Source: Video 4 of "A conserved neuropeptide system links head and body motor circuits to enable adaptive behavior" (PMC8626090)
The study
The authors examine how the neuropeptide NLP-12, related to mammalian cholecystokinin, and two cholecystokinin-like receptors, CKR-1 and CKR-2, affect worm movement on food and after removal from food. They use deletion mutants, overexpression, tracking, and activation or silencing of neurons.

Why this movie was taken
It is a representative recording of an animal carrying extra copies of ckr-1, labelled "ckr-1(OE)" in the frames. The ckr-1 genomic sequence, with its own promoter elements, was injected at high concentration into wild-type animals to make the line. According to the general methods, behaviour was filmed in one-day-old adults on agar plates with a thin lawn of OP50 bacteria, after 30 s of acclimation. Single panel, greyscale, no fluorescent marker; the worm appears dark. The caption calls it a 20-s video sped up 4×; it is unclear whether 20 s is the real recording time. No clock or scale bar is seen in the first and last frames.

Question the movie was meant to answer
Does raising the level of ckr-1 affect how a worm moves on food, in its posture or its path?

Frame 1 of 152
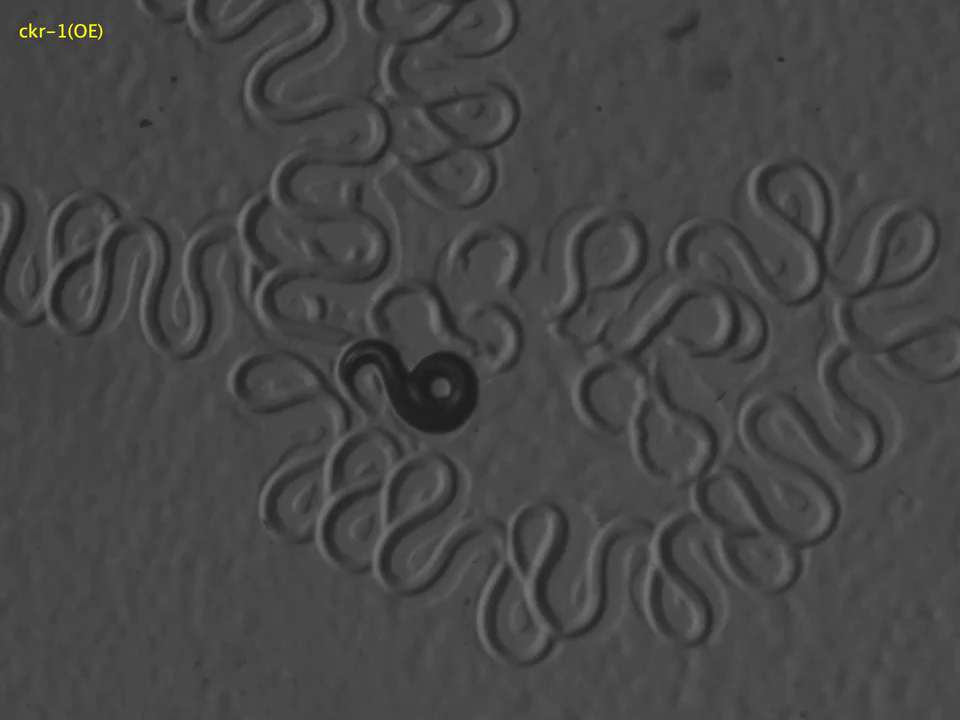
An adult worm lies on its side on a thin bacterial lawn, where it normally crawls by sending alternating dorsal and ventral bends along its body. Motor neurons excite body-wall muscle on one side while the opposite side relaxes, and head motor neurons set how deeply the head swings and so help steer. In other work, NLP-12 comes mainly from DVA, a stretch-sensitive interneuron, and its receptors are G protein-coupled: CKR-2 tunes motor neuron output along the body, while CKR-1 acts notably in SMD head motor neurons. Extra ckr-1 should make its target cells more responsive to NLP-12, so the movie asks whether bending and path change.

The animal is already bent far beyond a shallow crawling wave. One part of the body curls into a nearly closed ring, and the rest bends sharply the opposite way, so muscle on opposite sides is probably strongly contracted in neighbouring regions. A still cannot show whether this is a turn or a passing wave, and head and tail are not yet certain.

Grooves in the lawn record earlier crawling: deep, closely packed meanders, some crossing themselves. If this worm made them, exaggerated bending is habitual, though no wild-type control is shown here.

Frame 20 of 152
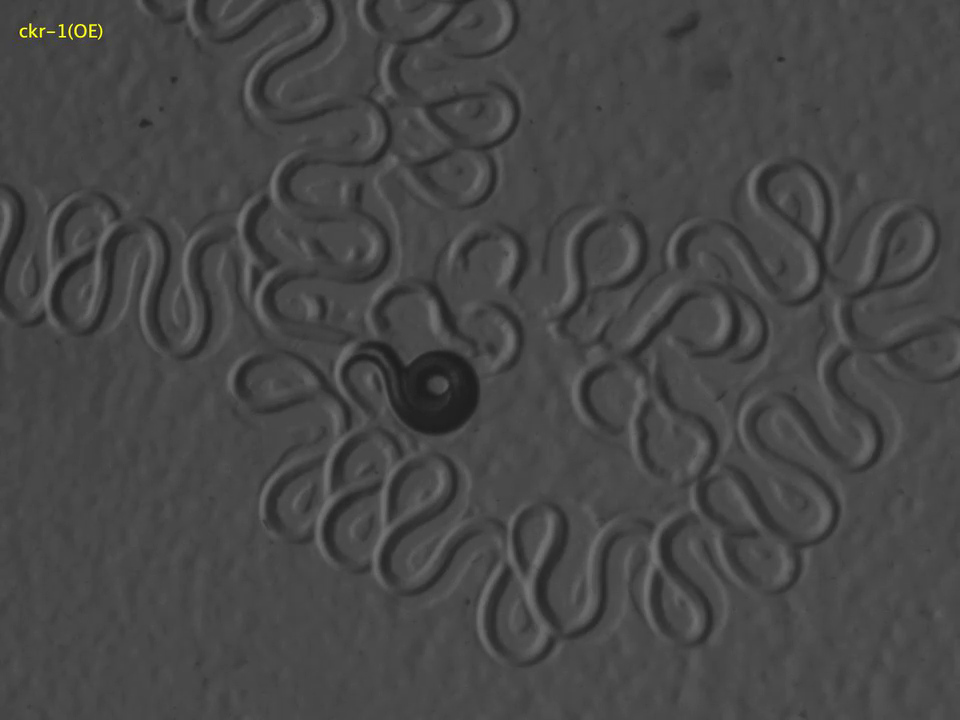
The worm is driving its front end deeper into the coil, so this looks like a tight forward turn rather than a pause, although progress is small and has almost stopped by the end. The free part of the body slides along its own bends toward the ring in two short pushes and narrows as it goes, as expected when a tapering tail is drawn after the body. The ring's opening first widens, then narrows again as a tip tucks inward against the inner wall. That makes the coiled end the likely head and the free end the tail, settling the earlier doubt provisionally.

The bends stay almost fixed on the lawn while the body slides through them, so each bend is passing backward along the animal, as in forward crawling. The head, however, keeps curving to the same side and has not yet swung back. Sustained drive to head and neck muscle on one side, perhaps from SMD neurons made more responsive to NLP-12, could produce this, but neural activity is not visible here. Whether the curve is ventral, as in typical omega turns, cannot be told.

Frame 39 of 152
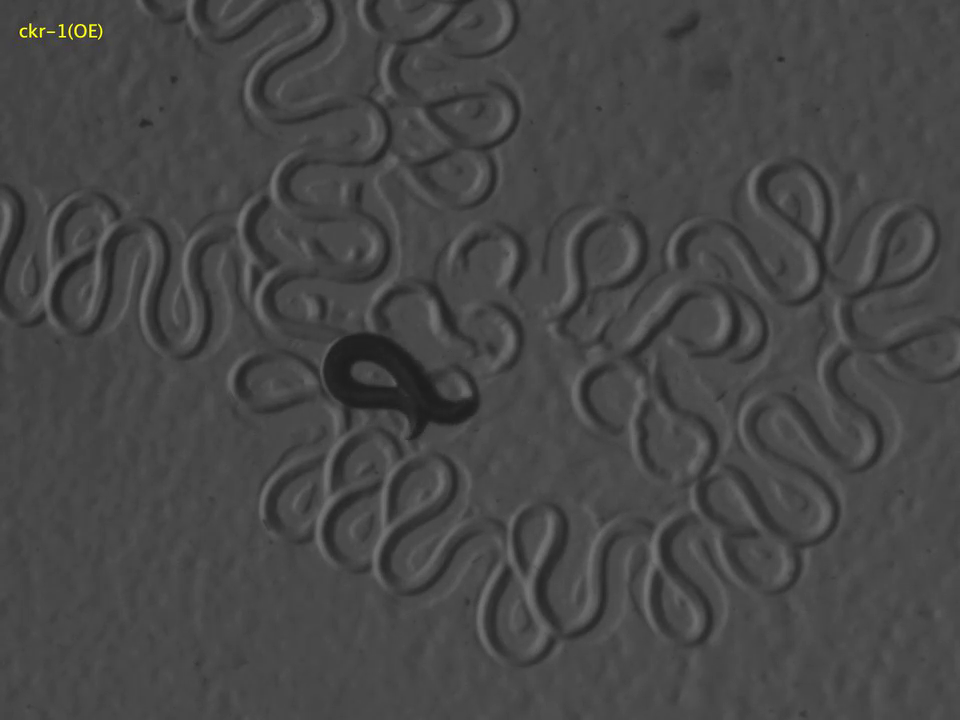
The worm has switched from forward turning to backing out. The thin free end pushes outward and the body follows it through the neighbouring bend, which thickens as the midbody arrives, while the coil empties and leaves its ring imprinted in the lawn. A slender, pointed tip now projects past the body, supporting the earlier call that this end is the tail and that the head was in the coil.

The bends again hold their place on the lawn, so they now travel along the animal from tail toward head. In other work, reversals occur when AVA-type command interneurons drive A-class motor neurons and the forward circuit is suppressed; that switch probably happened here, though its trigger is unknown.

The tail does not back out straight. It curls opposite to the old coil and crosses the body, forming a second loop. Deep bending therefore persists in reverse and reaches beyond the head, perhaps because body motor neurons are also overdriven, although the existing groove may have guided the first bend.

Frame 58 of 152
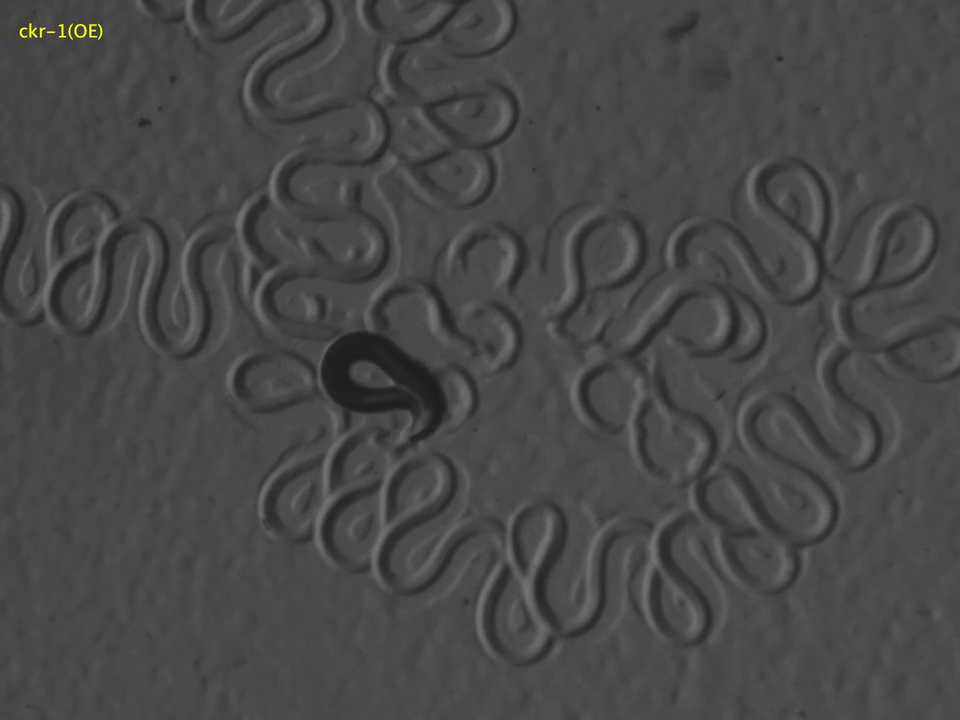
The worm ends its reversal and starts forward again on a new heading. At first it keeps backing up, pulling its head out of the old coil while the tail tip hooks beyond the body. As the head clears the coil it does not stay in the old groove but swings to the opposite side, the same side as the large midbody bend, while the tail is still pushing outward. Only then does the tail withdraw, leaving its groove in the lawn, so the animal folds into an omega-like shape. The backward-to-forward switch probably means that AVB-type command neurons and B-class motor neurons have regained control, though the two ends overlap and the exact moment is hard to fix.

The new head bend thus begins before forward travel does. In other work, SMD and RIV neurons are implicated in such steep head bends after reversals (PMC3614513). Extra CKR-1 in SMD could deepen this bend, but wild-type worms also make omega turns, so this single manoeuvre does not prove it. For now, the worm reorients with little net travel.

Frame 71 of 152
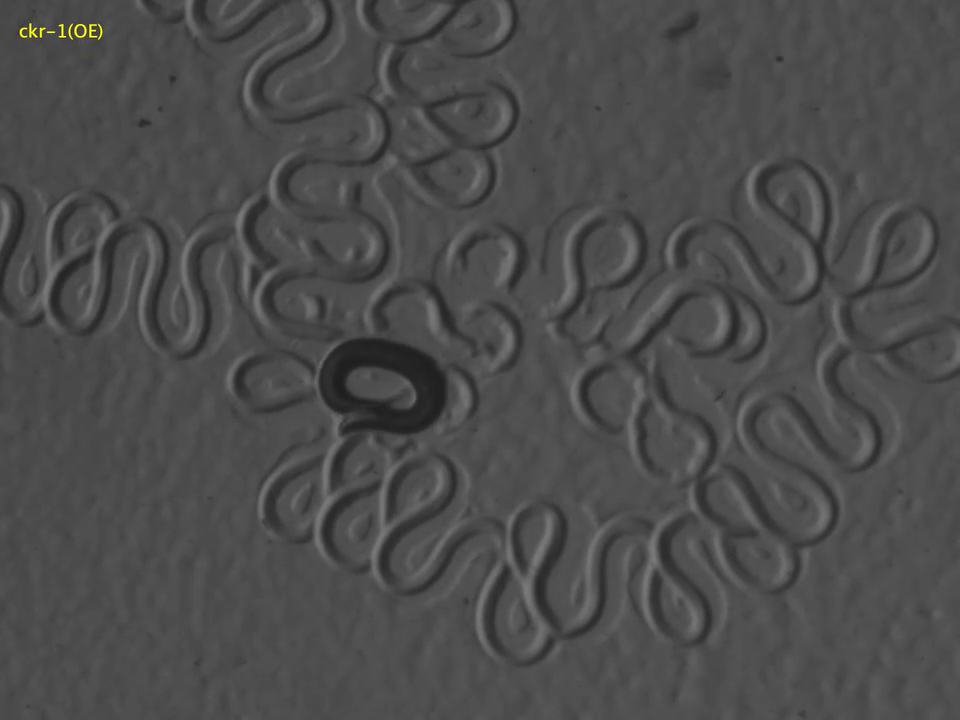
The worm is completing the forward turn by driving its head around and past its own tail, so the omega closes into a full ring. The head end curls under at the far bend, slides along the outer side of the tail and finally projects beyond the ring. Meanwhile the pointed tail is drawn back along the inner side, supporting the head and tail assignments and forward movement.

Nearly the whole body now curves toward one side, so muscle on that side is probably shortened along most of the animal while the opposite side is relaxed. The total bend approaches a full circle, deeper than needed simply to reverse heading, and the worm gains little ground. Prolonged one-sided SMD drive, strengthened by extra CKR-1, could keep the head turning this long; weak head proprioceptive feedback is another possibility. The tip may be starting to bend outward, but it is too early to call this the opposite head swing.

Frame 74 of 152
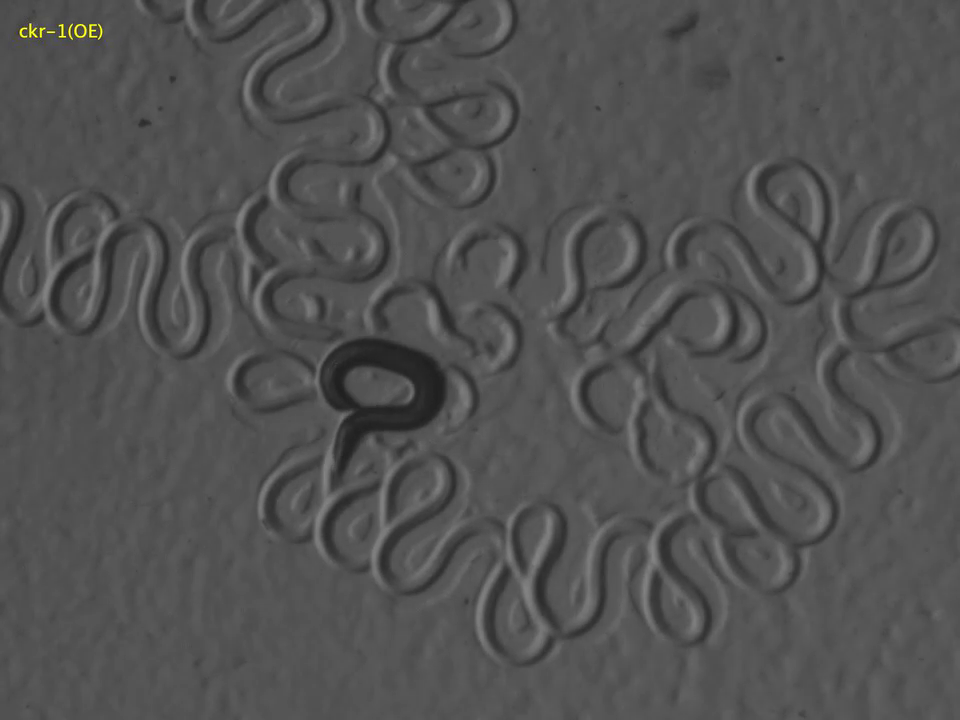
The worm breaks out of its one-sided coil by swinging its head the opposite way, confirming the reversal of curvature that was only hinted at earlier. The head bends sharply away from the ring almost at once, then lengthens outward as more of the neck slides through the same bend. Meanwhile the tail tip withdraws from inside the ring, and the ring holds its place on the lawn, so the animal is still moving forward.

Head and neck muscle has probably relaxed on the inner side of the coil and contracted on the other, as the dorsal and ventral SMD and other head motor neurons exchange dominance. The alternating head rhythm therefore still works in this animal; what looks exaggerated is the depth of each bend, as expected if extra CKR-1 strengthens SMD output. The head is following an older groove beside its own body, however, so the lawn may have helped set the new direction.

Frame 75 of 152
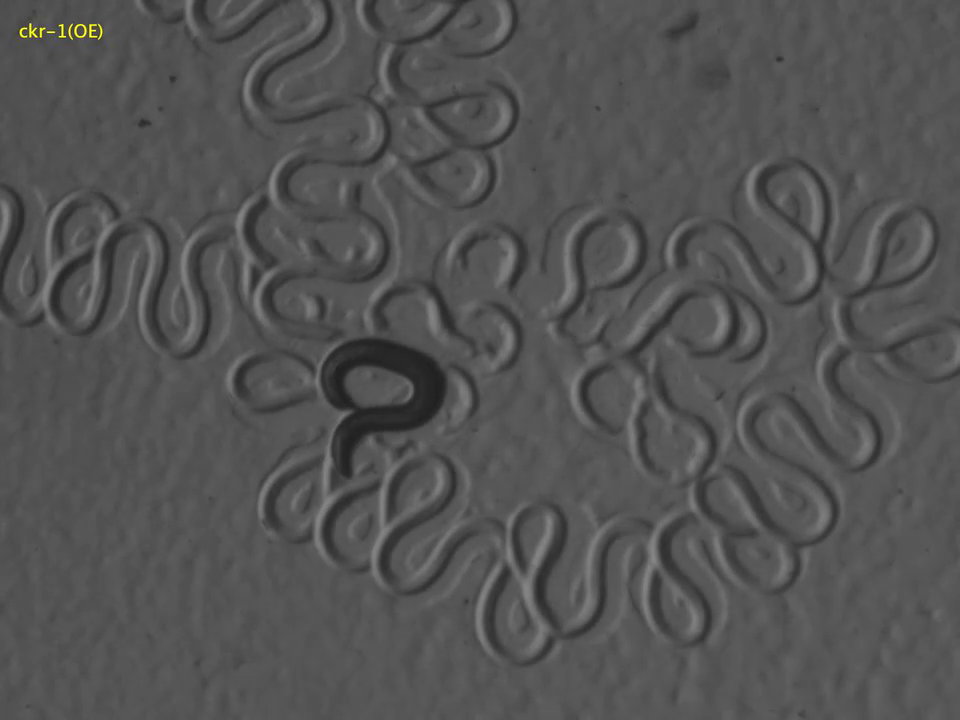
The worm is deepening its new head bend as it feeds more of its neck out of the ring. The projecting part was slender and fairly straight a moment ago. It is now thicker and rounded at the neck, with a blunter tip turning inward, off its former line. The tip mainly shifts sideways and gains little distance, so most of the change is bending, while the ring barely moves on the lawn. The blunt end supports calling it the head, although the tail, probably hidden where the ring closes, cannot be traced.

The bend keeps the direction of the last swing, so the dorsoventral switch has held and was not a brief flick. SMD and other head motor neurons on this side are probably still driving muscle, and extra CKR-1 could prolong that drive. The head has also curved away from the groove beside it, which weakens my suggestion that the lawn set its heading.

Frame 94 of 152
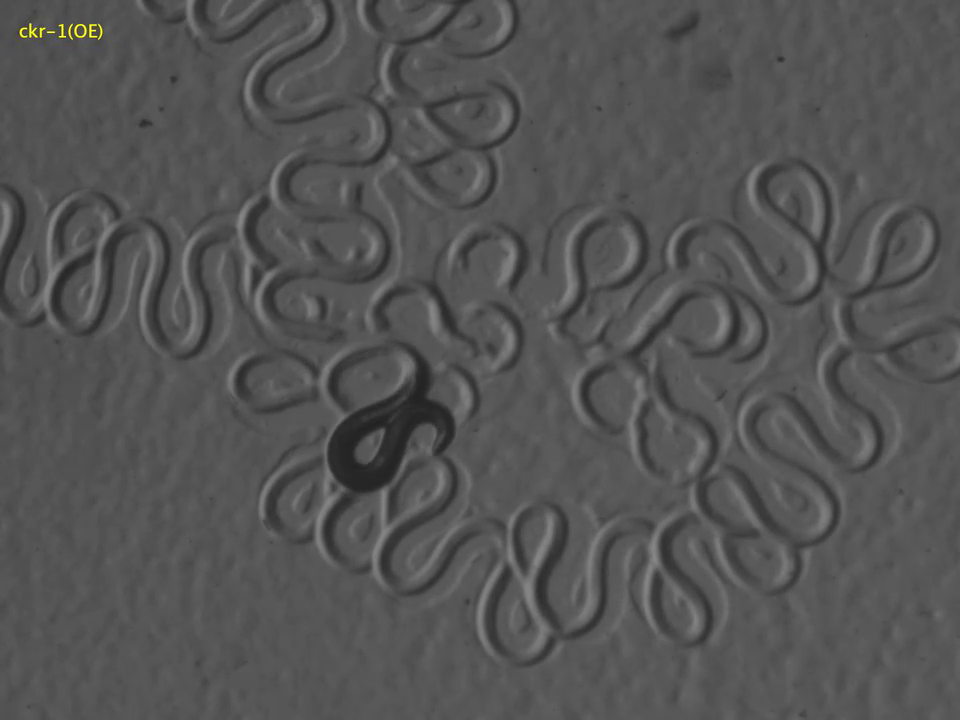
The worm has now left the omega turn and crawls forward, but its ordinary head swings are still deep enough to make loops. The head keeps curving the way it was until it meets its own midbody and closes a second ring. It presses there briefly, then emerges bending the opposite way and hooks over. Meanwhile the body feeds out of the first ring, leaving it imprinted in the lawn, and the slender tail follows last, which firmly supports the head and tail calls.

Both bends stay nearly fixed on the lawn as the body slides through, so body-wall muscle is relaying each head bend backward. Head motor neurons are evidently still alternating sides, but each swing goes far, consistent with extra CKR-1 boosting SMD output. Touching its own body may have helped trigger or deflect the latest reversal of curvature.

The fresh loops resemble the older closed meanders nearby, strengthening the idea that such bending is habitual in this animal and costs it net travel.

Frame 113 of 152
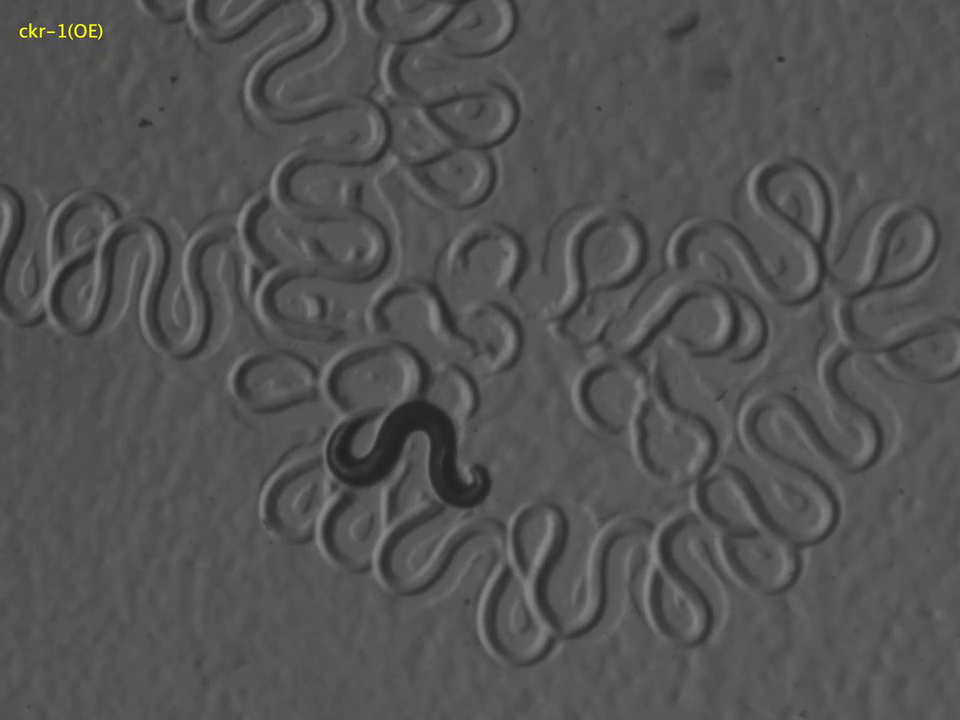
The worm continues crawling forward, alternating deep head swings without closing another loop. Its head first curls further inward, nearly to its own body, then uncurls, extends, and bends the opposite way, ending in a tight hook. The body follows through bends that stay almost fixed on the lawn, and the slender tail leaves the first ring and rounds the second, which opens as it empties.

The head uncurls before much of the neck has passed, so its most extreme curl is not fully passed down the body: the bend left behind is a wide arch. The tightest flexion is thus confined to the head and neck, where SMD acts, consistent with extra CKR-1 strengthening head motor output. Relay along the body appears intact.

At its tightest curl the head tip stays about a third of a body width clear of the body, so self-touch does not seem needed to end a swing, weakening that earlier suggestion. With its loops open the animal extends its head to new ground, but its centre moves less than a tenth of a body length along a strongly meandering path.

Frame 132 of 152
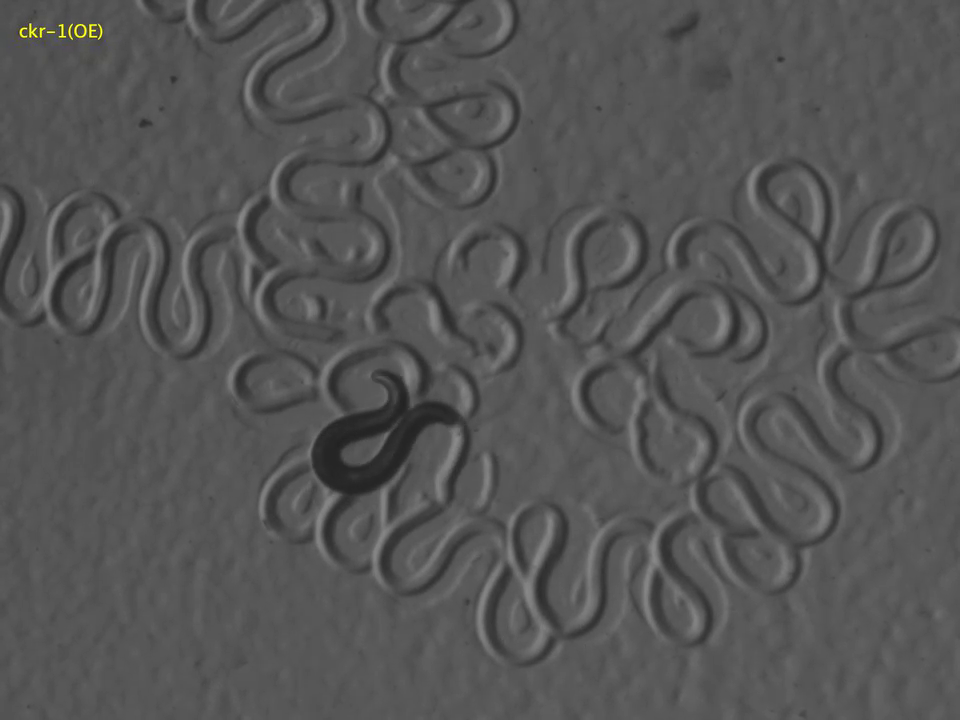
The worm abandons its forward run and reverses again. Its head first partly uncurls from the tight hook while the body hardly moves, then withdraws and leaves the hook imprinted in the lawn. The head and neck straighten and then bend only gently as they are pulled back over the arch they made earlier. Head-bending drive has probably weakened as AVA-type command neurons and A-class motor neurons took over; in touch-evoked reversals, RIM neurons release tyramine that suppresses head movements (PMC3614513), and something similar may act here. The trigger is not visible.

The slender tail leads, rounding the rear bend, passing close against the midbody to close a loop again, and curling the opposite way into the old ring. The tip hooks more tightly than the ring's groove and lies inside it, so the groove alone does not set this bend. The tail's own muscles are probably contracting strongly on one side. Deep bending during backing thus recurs, suggesting that body motor output is also altered, although without a wild-type control CKR-1 cannot be singled out.

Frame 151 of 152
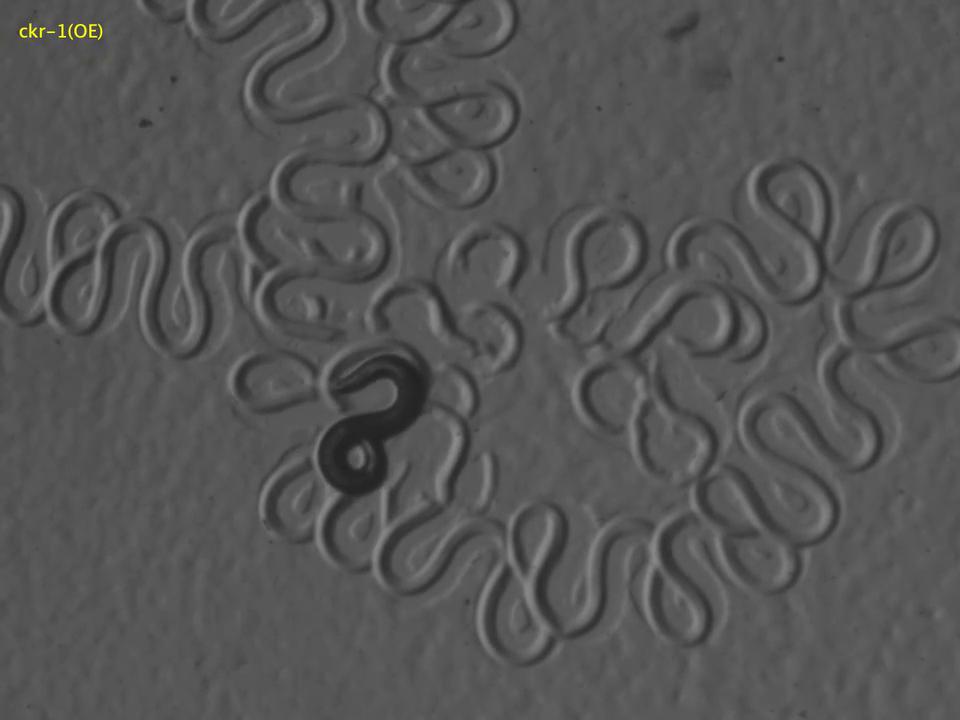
The worm keeps reversing, and its head and neck now curl tightly as it backs up. The head first withdraws past the crossing point, nearly straight. It then bends toward the inside of the midbody loop, so the long teardrop becomes a round ring that goes on shrinking as the head end tucks against the body. Because this leaves the wider old bend, muscle on the inner side is probably contracting actively. Meanwhile the tail gains almost no distance and only shifts sideways, so backing nearly stalls while the head coils; then the tail straightens and pushes outward across the old ring as backing resumes.

In other work, SMD and RIV neurons bend the head steeply as a reversal gives way to an omega turn. This may be such a turn beginning, with extra CKR-1 deepening it, but no forward movement is seen yet. The tail's tight hook has opened into a wider curve, so the strong contraction I inferred there was brief.

This animal repeatedly bends deeply enough to loop in both directions and makes little progress, consistent with excess CKR-1 signalling; showing causation needs controls.

